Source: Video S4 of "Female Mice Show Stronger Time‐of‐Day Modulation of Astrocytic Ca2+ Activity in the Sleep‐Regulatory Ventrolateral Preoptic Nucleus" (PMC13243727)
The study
The authors image spontaneous calcium activity of astrocytes in the ventrolateral preoptic nucleus (VLPO), a sleep-promoting hypothalamic nucleus, in acute brain slices from male and female mice prepared at two times of day (ZT-2, light/rest phase; ZT-14, dark/active phase). They ask whether single calcium events and the functional astrocyte network depend on sex and time of day.

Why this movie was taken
It is the representative recording for one of the four groups, a female mouse sacrificed at ZT-14. Adult (P50-P60) GFAP-CreERT2::GCaMP6f mouse, tamoxifen-induced; astrocytes express the calcium sensor GCaMP6f (greyscale, brighter when calcium rises). Single-panel two-photon view (920 nm excitation, 40x water objective) of a 300 µm coronal slice at 32°C, with no drug, electrical or mechanical stimulation; a median filter was applied. The methods state 3 Hz acquisition for 5 min; the file has 469 frames, so the real time per movie frame is uncertain. No clock or scale bar is visible in the frames supplied.

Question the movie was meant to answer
What spontaneous calcium activity do astrocytes show in this slice: where, how often, how bright and how long, and is it related between cells?

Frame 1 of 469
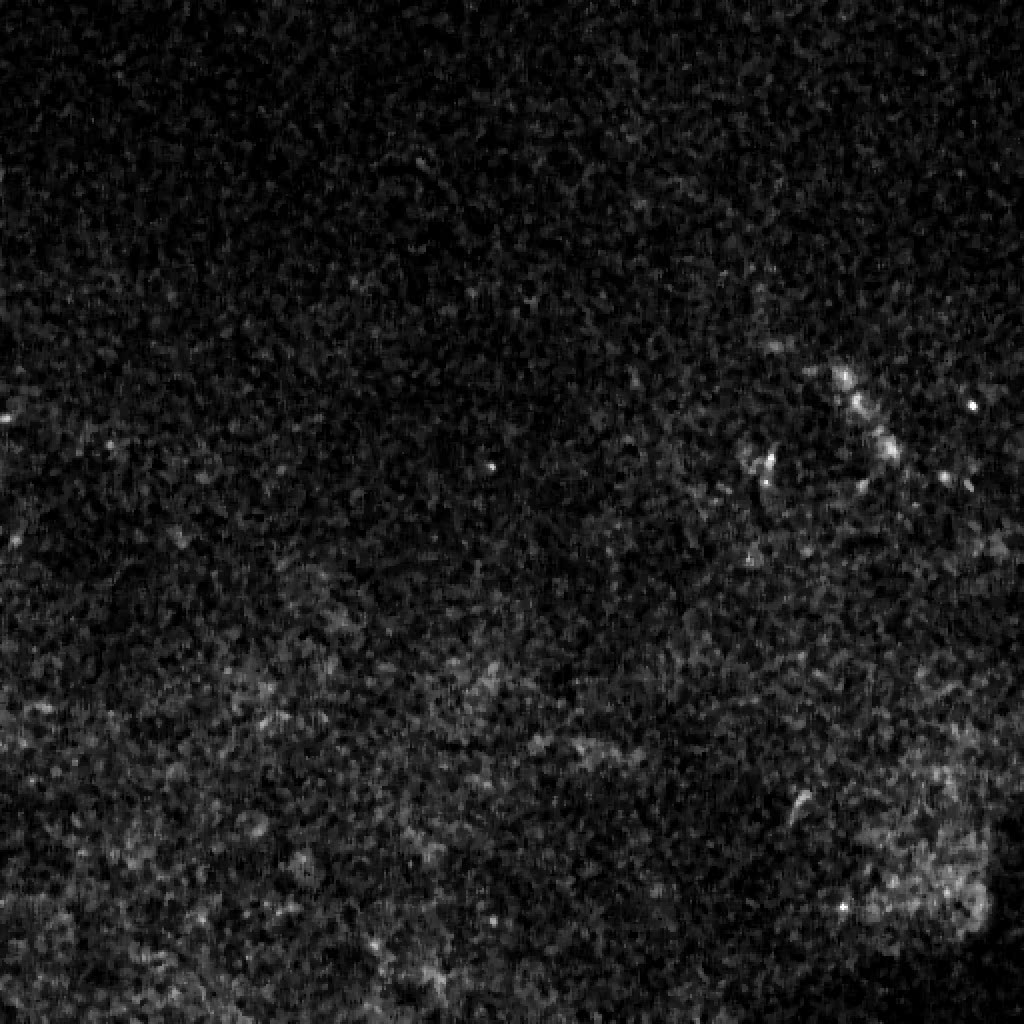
Astrocytes of the VLPO fill the tissue between its sleep-promoting neurons with fine, branched processes, and here they carry cytosolic GCaMP6f, so each one brightens as its calcium rises. In astrocytes elsewhere, calcium comes from IP3-gated endoplasmic reticulum stores, prominent in somata and large branches, and from entry across the membrane or release from mitochondria in thin processes (PMC8216559). Transmitters, ATP and adenosine can trigger these rises, while gap junctions and released ATP can link neighbouring cells. VLPO astrocytes are thought to influence sleep-active neurons partly through adenosine and metabolic supply (PMC4709579). With no stimulus applied, the recording asks what this network does on its own in a female slice prepared in the active phase.

At the start, most of the astrocyte network is near rest: the neuropil is dim and mottled, with only a few faint rounded profiles that may be somata. Signal is higher in a beaded, linear process, perhaps a main branch or an endfoot along a vessel, in a few small spots, and in a diffuse territory that ends abruptly at the slice edge, with probably only bath in the dark area beyond. Dense astrocyte processes at a tissue surface could make that territory bright, but this is a guess. One frame cannot separate raised calcium from dense sensor or autofluorescence; uneven expression or depth could also explain the dimmer half. Only changes over time will show which sites are active.

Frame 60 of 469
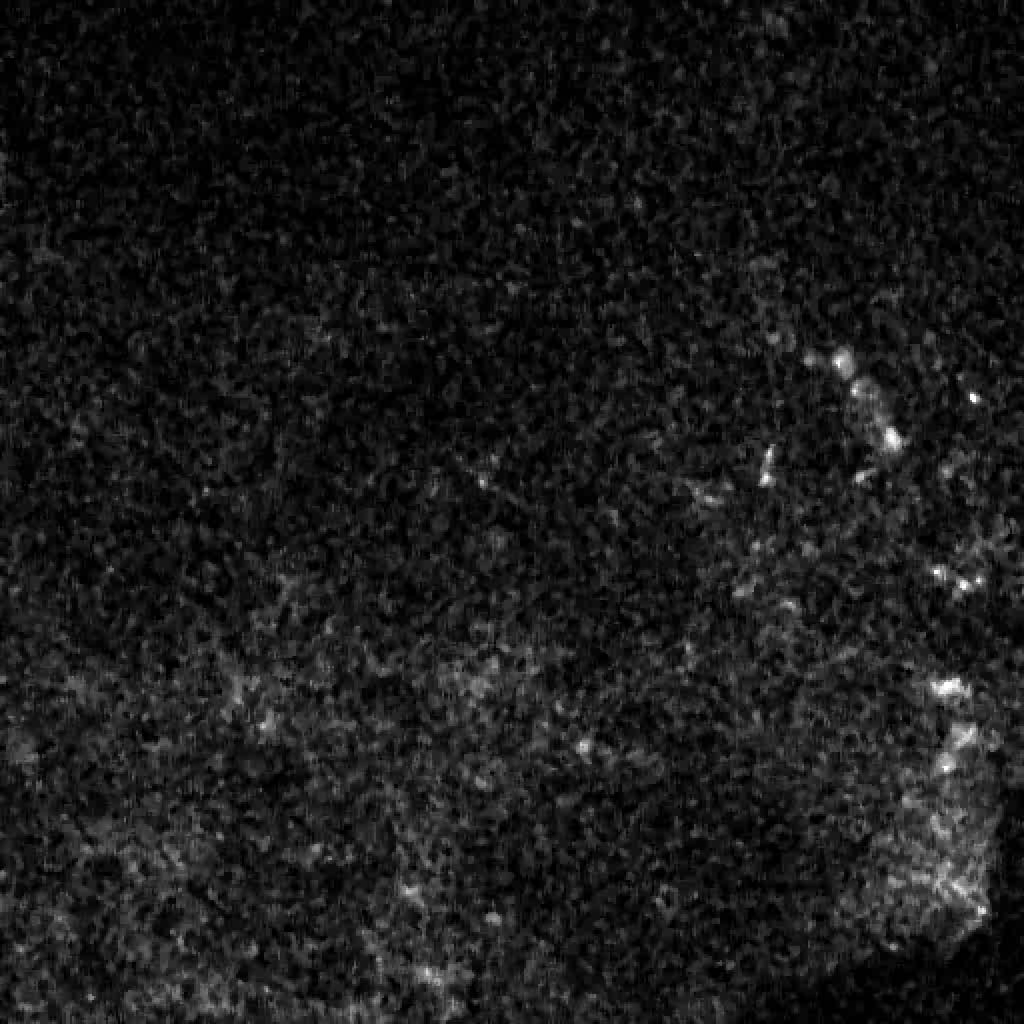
Astrocytes are now generating local calcium events on two timescales. A short, straight process far from the beaded branch, toward the dimmer tissue, lights up along its length at frames 11–14 and again at 44–47, rising within a frame or two each time. A compact site elsewhere in the neuropil is longer and stronger, active at about 23–27 and again at 31–37. Return to the same place, with the process keeping its own outline, fits repeated microdomain release and argues against drifting particles.

A longer response begins around frame 50 beside the diffuse territory, where several compact sites light up within ten frames; the one nearest the territory jumps at 58. By frame 60 those nearest the territory are brighter and larger, while a pair farther away remains active. Near-coincident onset suggests branches of one astrocyte or coupled neighbours, probably sharing IP3-driven store release, but no travelling wave is resolved.

The beaded process stays bright, so much of its signal may be baseline sensor or autofluorescence; its lower end and side branch strengthen around frames 40–50 and then fade, suggesting superimposed calcium activity. The rest of the network stays near rest.

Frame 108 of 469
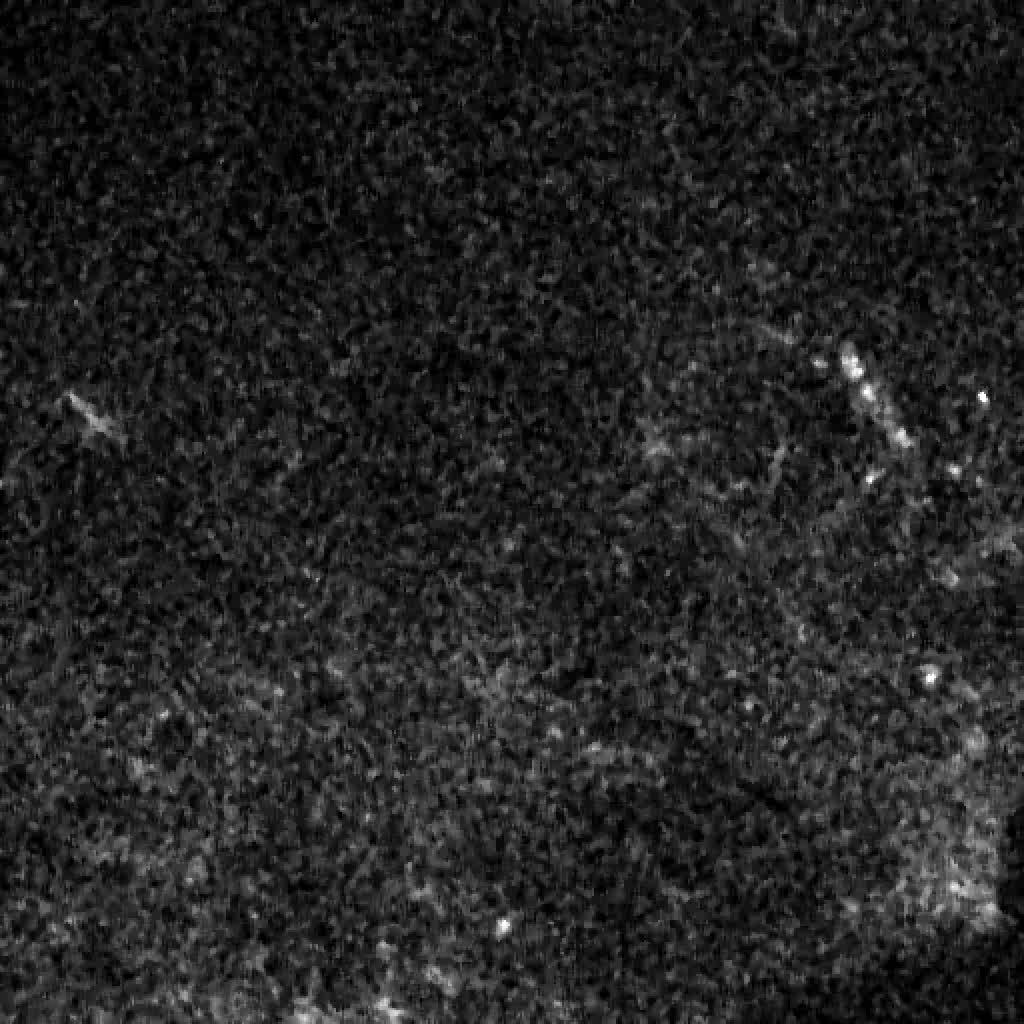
Calcium activity shifts to the astrocytes across the previously quiet neuropil, while the response beside the diffuse territory ends. There, the upper site fades after about frame 68, while the lower one stays strong from 58 to 76 and then drops by 79. Staggered decay suggests separate local clearance, probably by SERCA pumps and calcium extrusion, rather than one cell-wide switch.

At the outer margin of the neuropil, one branched astrocyte lights up in sequence. Its inner arm is active at frames 67–70, and at 74–78 the central hub and other arms follow. The hub, where thick arms meet, may be the soma, so a process signal could have recruited it. The arm that leaves the imaged field fires again at about 103–107 with the hub quiet.

Elsewhere, the compact site first seen at 23–37 fires again at 62–66 and 83–91, the last time as two neighbouring branches, and a nearby site active at 84 is dim at 92 and bright at 99–102. This recurrence fits store release, recovery and renewed release. By 108 this area is quiet, while a thin process farther away is active.

The tissue slips slightly around frames 80–84, so small changes in fixed structures such as the beaded process across that step need not be calcium.

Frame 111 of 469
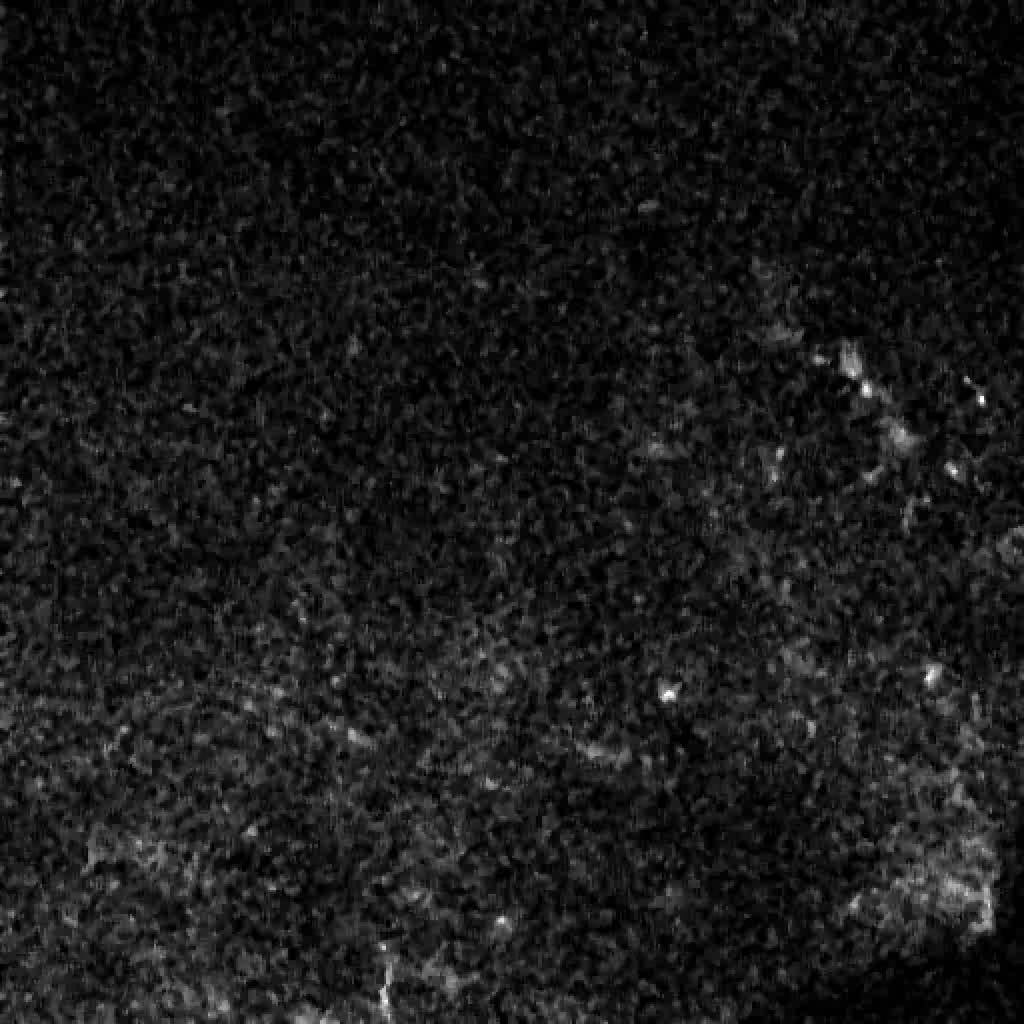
Astrocytes are producing small, brief calcium signals at separate sites, and consecutive frames now show how fast some are. The thin process that was active far from the beaded branch dims within one frame and is lost in the background by frame 110. In so thin a compartment, a small calcium load can be diluted and pumped out quickly, so this fits a local microdomain signal, although a slight focus shift could also hide the process.

As it fades, a compact site in the central neuropil emerges at frame 110 and is clearly brighter at 111, even though the surrounding neuropil is no brighter, so a field-wide gain in brightness cannot explain it. At the outer margin, the branched astrocyte's arm that leaves the imaged field, dimmed since about 107, sharpens into a line again by 111 while its hub stays quiet, so this is a renewed signal within one branch. These sites are far apart and nothing is seen spreading between them, which favours independent local release. The diffuse territory and beaded process largely persist.

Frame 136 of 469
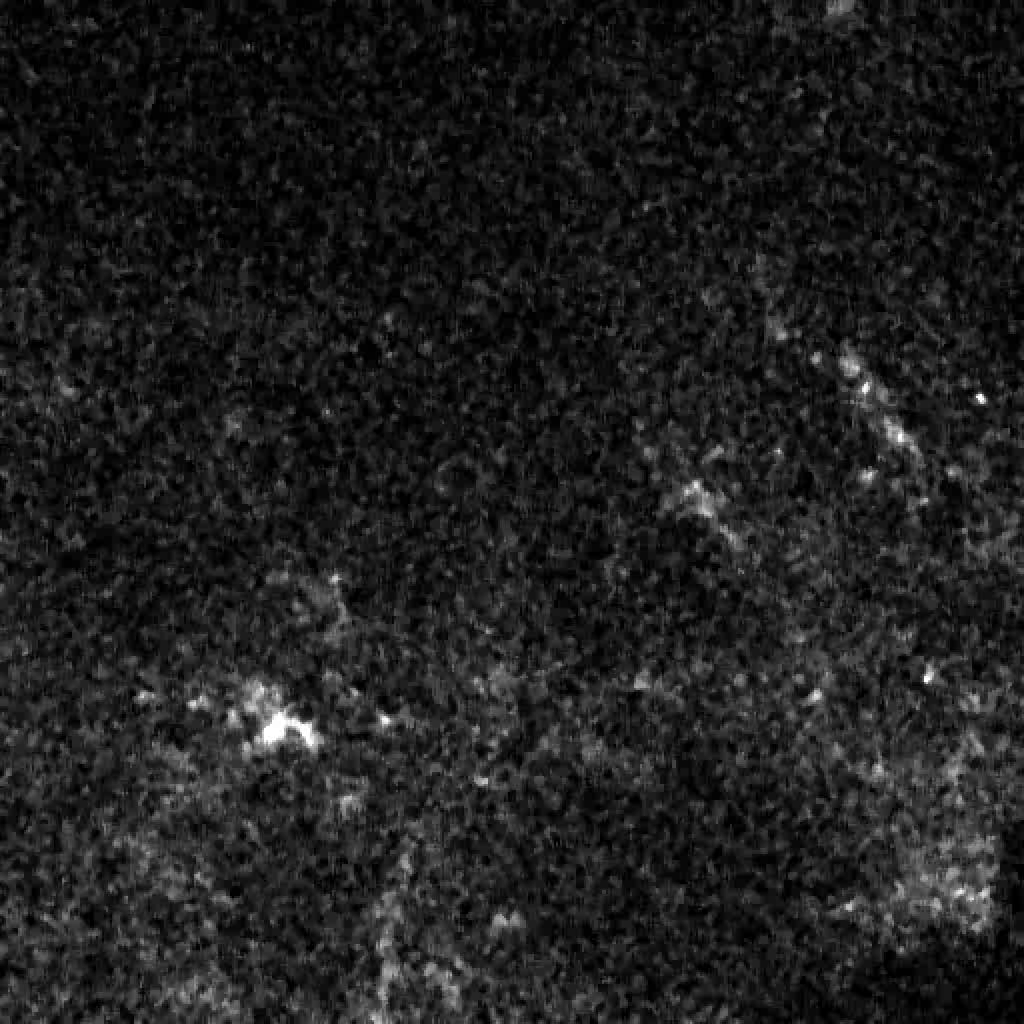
Astrocytes in the neuropil far from the beaded branch now fire repeatedly and recruit nearby sites. The thin process toward the dimmer tissue and the margin astrocyte's outer arm flash at about frames 112–114, then a curved, branched profile brightens at 115 with a second process below it. Both have largely faded by 119. The curved profile stays quiet at 123 and 128, then lights up again in the same place at 132. That recurrence fits store release, recovery and renewed release, although fresh transmitter input could also restart it.

The second episode is broader: a small site below the curved profile, active by 132, grows in place through 133–135 into the brightest branched patch so far by 136, while the curved profile fades from 134. The overlap and order suggest calcium release being recruited within one arbor or between coupled neighbours. Signal does not visibly cross the gap between the two, so shared input is also possible.

Near the beaded process, a separate branched site has stayed active since about frame 128, its arm clearer by 136, suggesting a more sustained response. Independent microdomains alone therefore no longer describe all the activity.

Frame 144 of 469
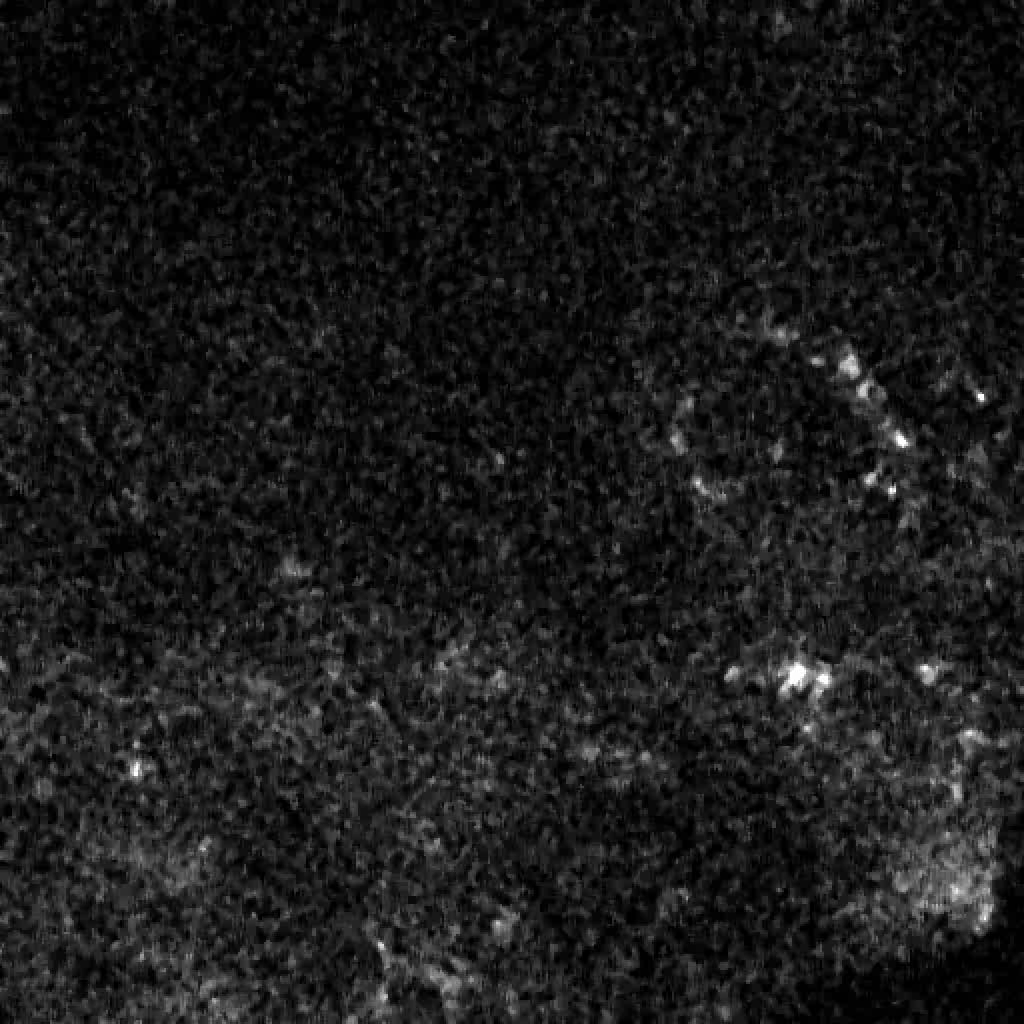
The branched astrocyte at the outer margin of the neuropil now fires as a whole, the strongest event so far. Its hub and two thick arms are near baseline at frame 137 and all bright at 138. The hub fills out to its peak at 139, stays bright through 141–142 as the arms thin, and is nearly lost by 143. The triangular hub with thick arms is probably a soma with its main branches. A large, regenerative release from IP3-sensitive stores would fit; near-simultaneous onset means any spread from arm to soma took no more than about a frame. Thin arms, with more surface for their volume, would clear first.

The branched patch farther into the neuropil is still bright at 137 and fades over 138–139, as a small site just beyond it strengthens. The margin cell starts while these are active, so recruitment between them is possible, but the tissue between stays dark and coincidence remains likely.

Near the diffuse territory, a separate group of compact sites builds gradually from about 139 and is bright at 143–144. Meanwhile, the longer response beside the beaded process breaks into weak spots, so it is declining.

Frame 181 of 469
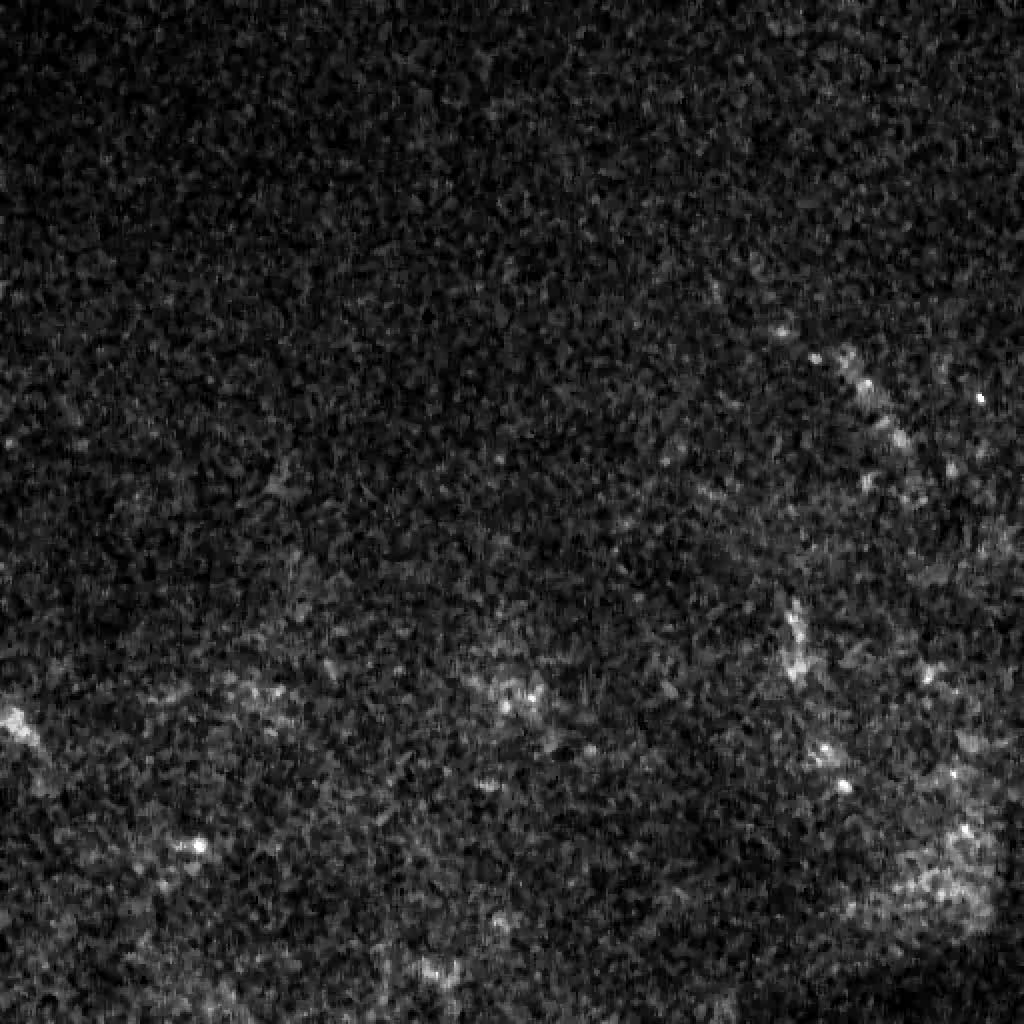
The branched astrocyte at the outer margin again turns a branch signal into a whole-cell event. Its side arm brightens from about frame 151 and stays bright alone for some twelve frames. At 163 signal joins the arm to the hub, and by 164 the hub and the other thick arms are alight, giving a larger surge than at 139. The hub fades by 169 and the side arm by about 171. This order fits calcium building in one process until it recruits the stores of the soma, although separate input to the soma remains possible.

Far from the beaded branch, other active sites change almost completely within several frames, as expected of brief microdomain signals. A rounded profile with a diffuse halo flares at 160–164, in the place of the branched patch that was bright near 136, and a compact, curved profile beside it follows at 168–170. A branch hub releasing stored calcium repeatedly would fit, but these could be separate compartments.

Near the diffuse territory, the compact group breaks into spots by 150 and fades. It is active again around 167–169 and 178 and, by 181, joins an elongated process. Recurrence with a changed footprint suggests local store refilling and different branch recruitment, without demonstrating a travelling wave.

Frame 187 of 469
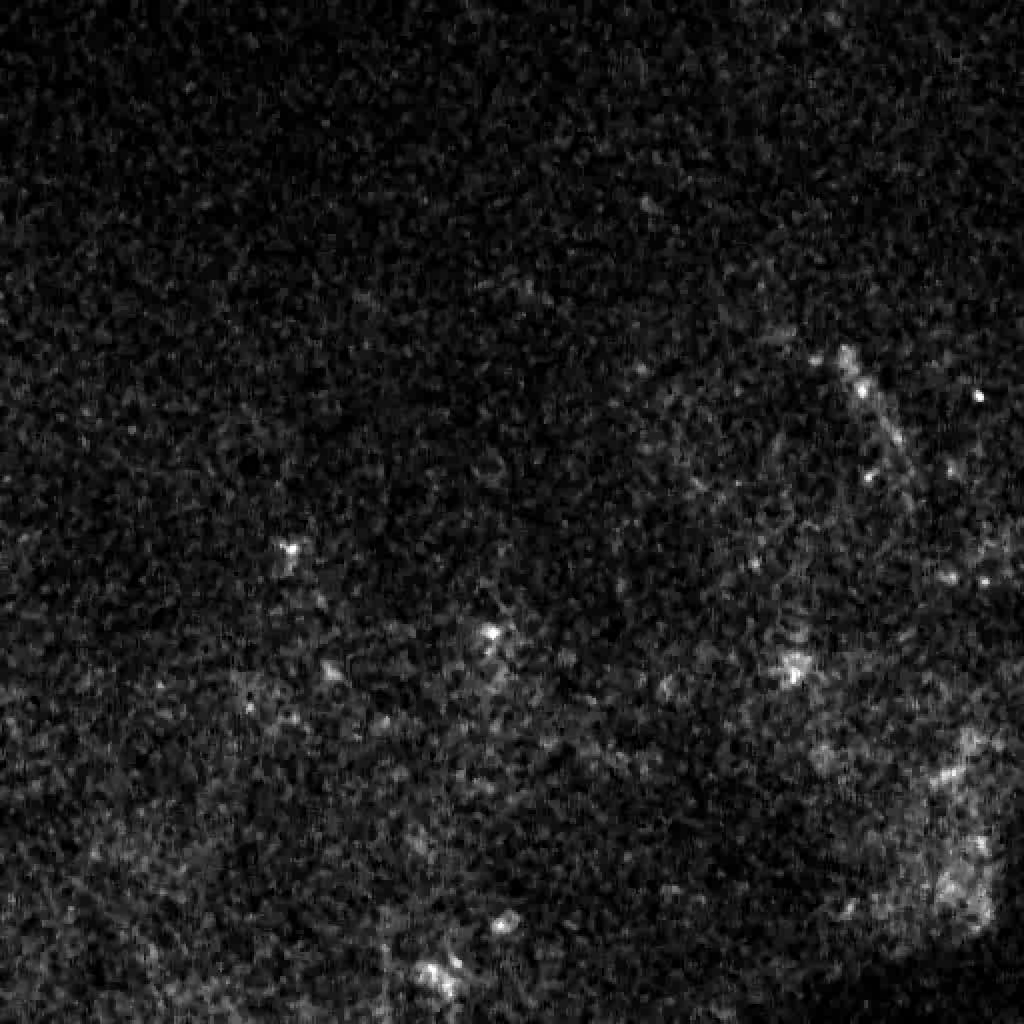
The astrocyte near the diffuse territory turns the activity in its elongated process into a stronger, more compact calcium release. The upper part of the process fades over frames 181–183 as its lower end brightens sharply, peaking around 184–185 as a branched cluster, perhaps a branch hub or soma. It shrinks through 186–187, so the rise takes about two frames and the decay is somewhat slower. The order fits a process signal recruiting IP3-sensitive stores in a larger compartment, which pumps then clear; overlapping neighbours could look similar. The paired sites just below weaken as this hub fires, so the response narrows rather than spreading outward.

A distant neuropil site emerges at 182, peaks near 184–185 and is fading by 187. The overlap could mean shared input or chance, as nothing is seen travelling between them. In the central neuropil, activity shifts from a diffuse patch to a nearby compact site by 187. The margin astrocyte's side arm brightens gradually to 186–187 while its soma stays quiet, so a branch signal does not always recruit the cell.

